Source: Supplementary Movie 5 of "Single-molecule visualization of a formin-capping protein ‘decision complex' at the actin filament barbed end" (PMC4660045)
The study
The authors use purified proteins, without cells, and multi-colour single-molecule TIRF microscopy to ask how two proteins that act at the barbed end of actin filaments affect each other: the formin mDia1, known to promote elongation, and capping protein (CP), known to arrest it.

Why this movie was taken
To follow one filament's barbed end with both proteins present. Blue/cyan: rabbit muscle actin, 10% labelled with AF488. Yellow: 549-mDia1. Red: 649-CP. Profilin is also present. In this type of experiment actin is 0.5–1 µM, mDia1 about 50 pM and CP 3–12 nM; the exact values for this movie are not given. Single merged panel. The arrowhead was added by the authors to mark the barbed end followed; its colour is annotation, not fluorescence. In the paper's merged figures the yellow and red channels are slightly offset; this probably applies here too. Images were normally taken every 5 s; no clock is printed. Playback 31×. Field 16 × 26 µm.

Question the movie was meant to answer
When are mDia1 and CP each present at the marked barbed end, and how does the filament's growth relate to this?

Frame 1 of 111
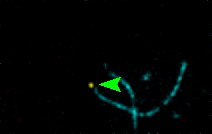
Purified actin, profilin, mDia1 and capping protein (CP) are here building filaments without a cell. An actin filament grows mainly from its barbed end. From other work, the mDia1 dimer encircles the last subunits there and steps onto each new one, while its FH1 arms deliver profilin-actin, so it both speeds growth and stays attached. CP, an α/β heterodimer, binds the same terminal subunits tightly and blocks addition. The two were long thought to exclude each other, so that a formin-bound end would be shielded until formin left. The experiment tests this by asking which protein sits on one end, moment by moment, and whether that end grows.

At present the marked barbed end appears to be formin-bound and free of CP: a single compact 549-mDia1 spot sits at the tip of a long, curved filament, with no 649-CP signal above the faint background. The small gap between the spot and the visible actin probably reflects channel offset and sparse labelling (one actin in ten), rather than detached formin. A second filament crosses the first and carries no visible mDia1. The filament is probably elongating, as mDia1 with profilin-actin predicts, but one frame cannot show growth; later frames must show the spot advancing as filament is added behind it.

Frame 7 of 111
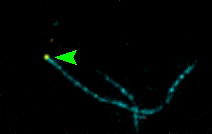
MDia1 is now clearly driving fast, processive elongation of the marked filament. The 549-mDia1 spot stays at the barbed end in every frame while new actin fills in behind it, and the length between the filament crossing and the tip roughly doubles, from about 6 to 13 µm. If frames are 5 s apart, that is about 0.2 µm/s, or some 80 subunits per second. The net gain far exceeds the filament's bending, so swaying cannot explain the advance. This is what a dimer would do if it stepped onto each incoming subunit while its FH1 arms supplied profilin-actin.

The spot now meets the visible actin, which supports the earlier view that the first gap did not mean detached formin. No lasting 649-CP signal appears at the tip, so the end is probably still uncapped. The crossing filament, without visible mDia1, gains little length by comparison, though the state and polarity of its ends are unknown.

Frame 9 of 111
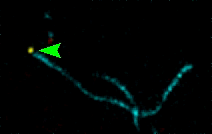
MDia1 keeps the marked barbed end elongating at an undiminished pace. The distance from the filament crossing to the 549-mDia1 spot rises from about 12.5 to 15 µm. At 5 s per frame this is again roughly 0.2 µm/s, or about 80 subunits per second. The gain looks smaller in the first step than in the second, but the filament also bends and straightens, so this is not good evidence of a change in rate.

A small gap has reopened between the formin and the visible actin, although they touched one frame earlier. Formin that had let go would be expected to diffuse away rather than lead the growing tip, so channel offset, movement of the free end between exposures, or sparse labelling is more likely.

A brief 649-CP signal lies more than 2 µm from this tip, beside a separate scrap of actin, so it is not evidence of capping here. With CP probably in solution, the marked end still shows formin alone and continues to grow.

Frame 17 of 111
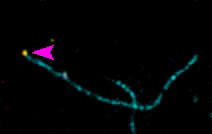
Capping protein has joined mDia1 at the marked barbed end, and elongation has stopped. The tip gains about another micrometre by frame 10 while carrying formin alone. In frame 11 a 649-CP signal appears over the 549-mDia1 spot, and from that same time point the filament stops lengthening; CP is present in every frame to 17, moving with the tip. Over those six steps the filament from the crossing to the tip stays near 16 µm, varying only with its bending, although at the earlier pace it should have gained more than 6 µm.

Formin has not been displaced: its spot remains at the tip. This argues against strict mutual exclusion and suggests a shared, paused end, in which CP probably blocks subunit addition while mDia1 keeps some grip. Overlap below optical resolution cannot show the contacts themselves, but simultaneous arrival and arrest make chance overlap unlikely, and mDia1 and CP have been shown to share a barbed end in a separate study (PMC4660058).

The separate CP-bearing actin scrap, probably a short capped filament, has come to lie against the filament's side, well behind the tip.

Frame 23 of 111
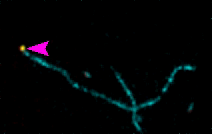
The barbed end remains arrested with mDia1 and CP both on it, so the shared state is long-lived rather than a brief collision. The 549-mDia1 spot stays at the tip, and 649-CP overlaps it in every frame; its strength wavers, but in frame 23 it is still close to its level in the preceding frames, so nothing suggests that CP is leaving. The whole visible filament holds at about 25 to 26 µm, although mDia1 alone would have added about 6 µm over six 5 s steps. Small changes between crossing and tip therefore reflect bending or sliding.

The pause has now lasted about 60 s, during which mDia1 would otherwise have taken thousands of steps. CP probably blocks the terminal subunits while mDia1 keeps a partial hold; which will leave first is not yet decided.

The short CP-bearing filament repeatedly leaves and meets the long filament's side, so it is probably a loose neighbour, not bound there.

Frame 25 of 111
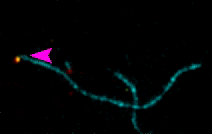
The shared end persists: mDia1 and CP are still together on the marked barbed end, and it remains arrested. 649-CP overlaps the 549-mDia1 spot at both time points and roughly doubles in strength by frame 25. The CP on the short neighbouring filament brightens at the same time, so a change in focus or excitation explains this better than a second CP arriving. The whole visible filament stays near 26 µm, whereas mDia1 alone would have added about 2 µm over two 5 s steps.

The pause has now reached about 70 s, with neither protein having displaced the other. The slight separation of their signals is probably channel offset and tip movement, not evidence of their arrangement on the end. On the short filament, CP now sits at one end, as expected for a capped barbed end.

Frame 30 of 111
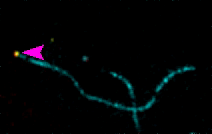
The mDia1-CP shared end holds, and the marked filament stays arrested. 549-mDia1 remains at the tip at every time point with 649-CP overlapping it. By frame 30 CP is only a thin rim beside the formin, a drop within its earlier flicker and so not evidence of release. The filament from crossing to tip stays near 16 µm, whereas mDia1 alone would have added about 5 µm over five 5 s steps.

The arrest has now lasted about 95 s, so CP probably still blocks the terminal subunits while formin keeps a partial hold. Both signals follow the tip as it sways, whereas another mDia1 spot nearby, off any visible filament, stays put and is probably stuck to the surface.

The short CP-bearing filament tumbles, briefly overlaps the long one and moves off again, consistent with a loose neighbour. The gap along the far arm closes in frame 29 and reopens, so it is not severing.

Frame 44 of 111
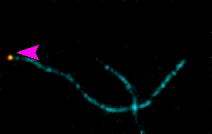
The shared barbed end is very stable: mDia1 and CP stay on it together throughout, and elongation remains blocked. 549-mDia1 marks the tip at every time point, and 649-CP overlaps it or shows as a rim that shifts side as the tip sways, with no lasting loss of either. The stretch from crossing to tip gains just under 1 µm, but the far arm shortens by about as much, so the filament has probably slid or rebent across its neighbour. Total visible length stays near 26 µm, whereas mDia1 alone would have added about 14 µm over these 14 steps of 5 s.

The arrest has now lasted about 165 s, so CP has yet to expel mDia1, and mDia1 has yet to free the end from CP.

The surface-bound mDia1 spot away from the filament goes dark in frames 36 and 40 and returns at the same place each time, so its dark spell in frame 44 is as likely to be dye blinking as release. The tip's formin shows no such gaps. The short capped filament drifts off, confirming that it was a loose neighbour; another scrap briefly appears with CP at one end, as ordinary capping would predict.

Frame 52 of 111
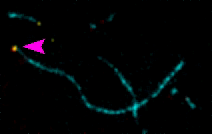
The shared mDia1-CP end stays arrested, and a second mDia1-bound filament now shows that conditions still favour fast elongation. On the marked tip, 549-mDia1 and 649-CP remain together at every time point, and total visible filament length stays near 26 µm. Formin alone would have added about 8 µm over these eight 5 s steps. The arrest has now lasted about 205 s.

Nearby, a short actin filament arrives with mDia1 at one end and no clear 649-CP there. It measures about 1 µm in frame 49, 2 µm in frame 51 and almost 4 µm in frame 52. That averages roughly 0.2 µm/s, like the marked filament before CP arrived, though part of the gain may be a tilted filament settling into the TIRF layer. If it is growth, actin or profilin depletion cannot explain the arrest, which supports a block by CP on that one end.

The lone surface-bound mDia1 is visible again from frame 45 at its old position, so it had blinked rather than left.

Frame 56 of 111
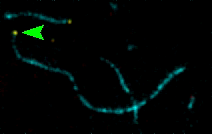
CP has left the marked barbed end and mDia1 has stayed, so the shared end has resolved back to a formin-driven, growing one. The 649-CP rim is still beside 549-mDia1 in frame 54, absent in frame 55 and still absent in frame 56. CP had flickered before without disappearing; this time the signal goes fully and crossing to tip lengthens by about 2 µm over two 5 s steps, while the far arm hardly changes. That is near the original 0.2 µm/s, and mere bleaching of the CP dye would not release the block. The arrest lasted about 220 s.

mDia1 thus probably kept enough hold to resume stepping once CP freed the terminal subunits. Replacement by a new formin is unlikely, given the unbroken spot and probably picomolar mDia1; in a separate study too, one labelled mDia1 stayed on through such a pause and then resumed growth (PMC4660058).

The neighbouring mDia1-bound filament doubles from about 4 to 8 µm in 20 s, confirming real growth and ruling out subunit depletion as the cause of the arrest.

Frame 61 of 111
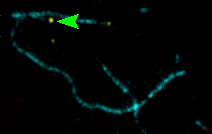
MDia1 has fully resumed processive elongation on the marked barbed end, confirming the release inferred from frames 54 to 56. The tip advances at every time point, by about 1.1 to 1.4 µm each, and carries 549-mDia1 throughout with no 649-CP signal. The filament gains about 6 µm in five 5 s steps, close to 0.25 µm/s, which is at least its rate before capping. The long stay beside CP therefore left formin's stepping and its use of profilin-actin essentially intact.

From frame 58 the newly added stretch of the marked filament bends over and runs along the neighbouring mDia1-bound filament, so their actin signals merge and the exact length is less certain. The tip's steady advance along that filament fits growth better than passive sliding, because the filament's older part barely shifts.

The neighbour also keeps growing behind its own formin, from about 8 to 12 µm. A separate short filament still bears CP at one end, so capping protein remains present while the marked end stays free of it.

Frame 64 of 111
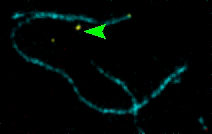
MDia1 continues to drive the marked barbed end at full speed. Its 549-mDia1 spot advances about 1.1 to 1.3 µm in each 5 s step, nearly 4 µm in all, or roughly 0.25 µm/s. The neighbour's formin-bound tip also moves on, by nearly 3 µm, so both ends still draw on ample profilin-actin. The short filament with CP at one end stays near 1.3 µm in the same solution, as expected if it is capped.

By frame 64 the marked tip has swung about 1 µm away from the neighbouring filament, so the two were probably only lying together, not cross-linked. Actin just behind the formin is hardly visible, probably because the free end is sparsely labelled or lifted from the TIRF layer.

A faint reddish edge on the tip's spot in frame 64 could be CP returning. It is within earlier flicker, and growth has not paused, so recapping would need CP to persist and the tip to stop.

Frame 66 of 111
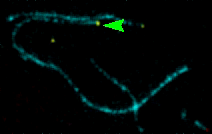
MDia1 is still elongating the marked barbed end, and the possible return of CP has not been borne out. The reddish edge on the formin spot in frame 64 is gone in frames 65 and 66, and the tip advances about 2.4 µm over these two 5 s steps, without a pause. A recapped end should have stopped, so the edge was probably flicker or channel offset.

Actin that was hardly visible behind the formin in frame 64 now reaches the 549-mDia1 spot again. This supports a free end that had lifted or swung away, rather than detached formin. The tip has returned to the neighbouring filament, but by frame 66 the two can be seen as separate, parallel strands. They are probably only lying close together, each lengthening at its own formin.

The neighbour's mDia1-bound tip also moves on by about 2 µm, while the short filament with CP at one end shows no clear growth.

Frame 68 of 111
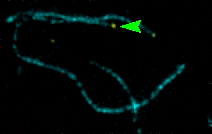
MDia1 keeps the marked barbed end elongating, so the end that was capped for over 200 s has now grown for over a minute with formin still on it. The 549-mDia1 spot advances about 1 µm in each 5 s step, close to 0.2 µm/s. The neighbour's formin-bound tip covers a similar distance while curving away. The crossing filament, with no visible mDia1, swings but shows no clear gain over the same 10 s.

CP is clearly still in solution: a bright 649-CP spot appears for one time point about 1 µm to the side of the neighbouring filament and is gone at the next. It touches neither growing tip, so it is probably a passing or briefly surface-bound molecule.

The marked tip carries no 649-CP above the level seen throughout this run of free growth, and its steady pace agrees: the end is open to CP but not yet recapped.

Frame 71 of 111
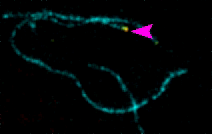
CP has probably rejoined mDia1 at the marked barbed end, and elongation is stalling again. The tip still gains about 1 µm up to frame 69, carrying 549-mDia1 with no lasting 649-CP. By frame 70 a CP-like signal overlaps the formin, and that step adds only about 0.5 µm; in frame 71 the signal is still there and the tip barely moves. The tint in frame 64 came with uninterrupted growth, whereas now a persistent signal and slowing coincide, the pattern seen at the first capping.

If so, the end ran free for about 75 s before a second CP bound over the same mDia1, so formin protects it only temporarily. The slight split between the two signals probably reflects channel offset.

Two time points are few. The neighbour's tip also curls back after frame 69 and its back end shifts, so it no longer shows clear growth for comparison, and bending could hide some gain in both filaments.

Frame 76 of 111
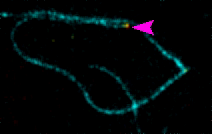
CP has now clearly recapped the marked barbed end over the same mDia1, and elongation is again blocked. 649-CP overlaps or edges the 549-mDia1 spot at every time point, and both sway with a tip that shows no net advance, whereas formin alone would have added about 5 µm over these five 5 s steps. This second arrest has lasted about 30 s, so forming a shared, paused end is a repeatable cycle on one filament, not a single accident.

The neighbour again supplies the comparison that was unclear at frame 71: its mDia1-bound tip, with no lasting 649-CP, advances about 5 µm, slowly at first, probably from bending, then over 1 µm per step. Actin and profilin are therefore still plentiful, and the block is local to the CP-bearing end.

By frame 76 that tip has reached the far end of the marked filament. The sharp angle and the retained formin suggest a chance encounter rather than end-to-end annealing.

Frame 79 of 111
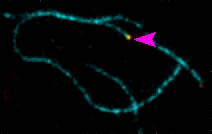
CP still blocks the marked barbed end, and CP may now be reaching the neighbour's formin-bound end too. On the marked tip, 549-mDia1 persists with 649-CP over it or at its edge. The tip swings sideways, about 1 µm away from the neighbouring strand, but shows no clear length gain where formin alone would have added about 3 µm. The second arrest has lasted about 45 s. CP's signal is weaker than in the first arrest but holds at the level it has had since frame 70, so nothing suggests release.

The neighbour's mDia1 leads its tip forward by about 1 µm and then 1.5 µm, passing the marked filament's far end, which confirms a chance crossing rather than annealing. In the last 5 s step the tip moves only about 0.6 µm, mostly sideways, and its spot turns CP-like. This would fit CP joining a second formin-bound end, but one time point cannot separate that from bending and flicker.

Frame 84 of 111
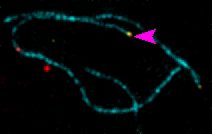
CP now appears to have stalled the neighbour's formin-bound end as well, strengthening the tentative reading at frame 79. At that tip a faint 549-mDia1 spot and a CP-like signal stay together or side by side throughout, and the end makes no net advance. Formin alone would have added about 5 µm over these five 5 s steps. A second filament thus probably forms the same shared, paused end.

The marked end remains arrested too, now for about 70 s: mDia1 persists with CP overlapping or edging it, and the tip drifts forward by about 0.5 µm and then back, as bending would produce. With both formin-bound tips halted, no growing end is left to test subunit supply, but the neighbour grew fast until its CP-like signal appeared.

From frame 81 another 649-CP spot stays at the marked filament's bend, far from either tip. It wobbles by a few tenths of a micrometre, more than the surface-bound mDia1 does, so it may be held loosely on the glass or beside the filament; either way it marks no barbed end of this filament. In frame 84 a brighter CP spot also lies beside the filament, again without affecting growth.

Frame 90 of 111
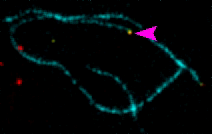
The mDia1-CP shared end is now holding both filaments at once, with neither tip elongating. On the marked end, 549-mDia1 persists while 649-CP varies from a faint edge to a clear overlap, and the tip only sways within about 0.6 µm. At the neighbour's tip, faint mDia1 and CP signals also stay together without net advance. Formin alone would have added about 6 µm to each over these six 5 s steps. The arrests have reached about 100 s and 55 s, so the second shared end is no longer a tentative reading: CP probably blocks both terminal sites while each formin keeps a partial hold.

Elsewhere, CP keeps its loose place at the marked filament's bend. The brighter CP spot that lay beside the filament moves onto its side in frame 87 and is gone from there at the next time point, with no change in either tip, so side contact does not account for the arrest.

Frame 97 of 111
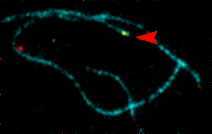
MDia1 has probably lost the marked barbed end, leaving CP to hold it alone. Through frame 93, 549-mDia1 and 649-CP share the halted tip. In frame 94, within one 5 s step, the formin spot sits about 1 µm behind the end of the visible actin, overlapping actin without CP, while faint 649-CP stays just past that end. The displacement persists in frames 95 and 96 and narrows to about 0.7 µm in frame 97. The filament shows no matching gain in length, so formin has moved back rather than been outgrown, though bending adds some uncertainty. mDia1 then moves with the swinging filament, so it is probably held on the filament's side, not stuck to the glass. Electron microscopy has shown mDia1 FH2 dimers encircling filament sides away from the end, apparently able to diffuse along them (PMC9816646).

The first arrest ended when CP left after about 220 s; this one, after about 120 s, ends with formin displaced. One shared end can thus apparently resolve either way. The weak CP signal makes this tentative; continued arrest would support it.

The neighbour's formin-bound tip, with its faint CP, also remains stalled.

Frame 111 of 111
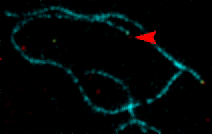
CP now appears to hold the marked barbed end largely on its own, and growth does not resume. The displaced 549-mDia1 is lost from the filament almost entirely within one 5 s step, between frames 97 and 98, falling to about a seventh of its signal. In frame 98 alone, an mDia1-like spot appears on the side of the neighbouring filament about 3 µm away, and by frame 99 it is gone. This could be the same formin transferring and then leaving, but another molecule landing at that moment cannot be excluded. 649-CP persists just past the visible actin through frame 111, about as strong as before formin was lost. The tip makes no net advance, although formin alone would have added about 14 µm over these 14 steps of 5 s. This supports the earlier reading that mDia1 lost its grip and CP stayed, so the two halts on this filament ended differently.

Formin probably dissociated from the filament, but a weak, fluctuating trace stays near the tip to the end, so incomplete loss or partial dye bleaching cannot be excluded. If some mDia1 remains, it is not driving elongation.

The neighbour's tip still carries mDia1 with CP, seen again together in frame 111, and has been stalled for about 160 s. Its shared end is unresolved. Formin thus neither excludes CP nor is immediately expelled by it: which protein leaves decides whether growth restarts.

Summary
MDia1 rides a growing actin barbed end and, with profilin-actin, speeds elongation; CP blocks subunit addition there. Times assume 5 s per frame. From 0 to about 50 s, mDia1 alone drove the marked end at about 0.2 µm/s, some 80 subunits per second. CP then joined without displacing it, and growth stopped for about 220 s. At about 270 s CP left, and the retained mDia1 restored the original rate for about 75 s. CP bound again at about 345 s, giving a second arrest with both proteins present for about 120 s. At about 465 s mDia1 had probably slipped off the end onto the filament's side; about 20 s later nearly all its signal was lost in one step, while faint CP persisted and growth stayed blocked until the movie ended at 550 s. A neighbouring formin-bound filament grew during both arrests, so subunits had not run out. It too stalled with a CP-like signal from about 390 s. The shared end is thus a paused intermediate, and its outcome depends on which protein leaves.

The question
At the marked end, mDia1 is alone in frames 1 to 10 and 55 to 69, and the filament grows fast. mDia1 and CP are together in frames 11 to 54 and 70 to 93, and it does not grow. CP appears alone at the end from frame 94, still without growth. The movie answers clearly that both proteins can occupy one end, that this end is arrested, and that CP's departure restarts growth (frames 54 to 61). It answers only partly how the second arrest ends, because CP is faint and residual mDia1 or bleaching cannot be excluded. Overlapping spots do not reveal molecular contacts.

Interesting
First, the two proteins probably loosen each other. Alone, each can hold a barbed end for tens of minutes or longer, yet here CP left after about 220 s and mDia1 after about 120 s. A separate kinetic study found the same: beside the other protein, CP dissociated about 10 to 30 times faster and mDia1 about 50 to 80 times faster (PMC4660058). Fairly sure of the principle, but two events here cannot give rates; measure dwell times of each alone and together, correcting for bleaching.

Second, mDia1 moved back about 0.7 to 1 µm and swung with the filament before vanishing (frames 94 to 98), and a formin-like spot then appeared for one frame on the neighbour's side. It might ride along filament sides and even transfer between filaments after losing an end; mDia1 has been seen encircling filament sides (PMC9816646). Moderately sure of the move to the side, low confidence in transfer; image faster with registered channels and anchored filaments.

Third, CP reached formin-bound ends after about 50 s (from the movie's start), 75 s and, on the neighbour, at least 150 s of growth. Formin slows CP binding without preventing it: the same study found CP binding 60-fold or more slower at mDia1-bound ends (PMC4660058). This movie alone cannot show the slowing, since CP concentration is unknown; vary CP and compare waiting times at ends with and without formin.

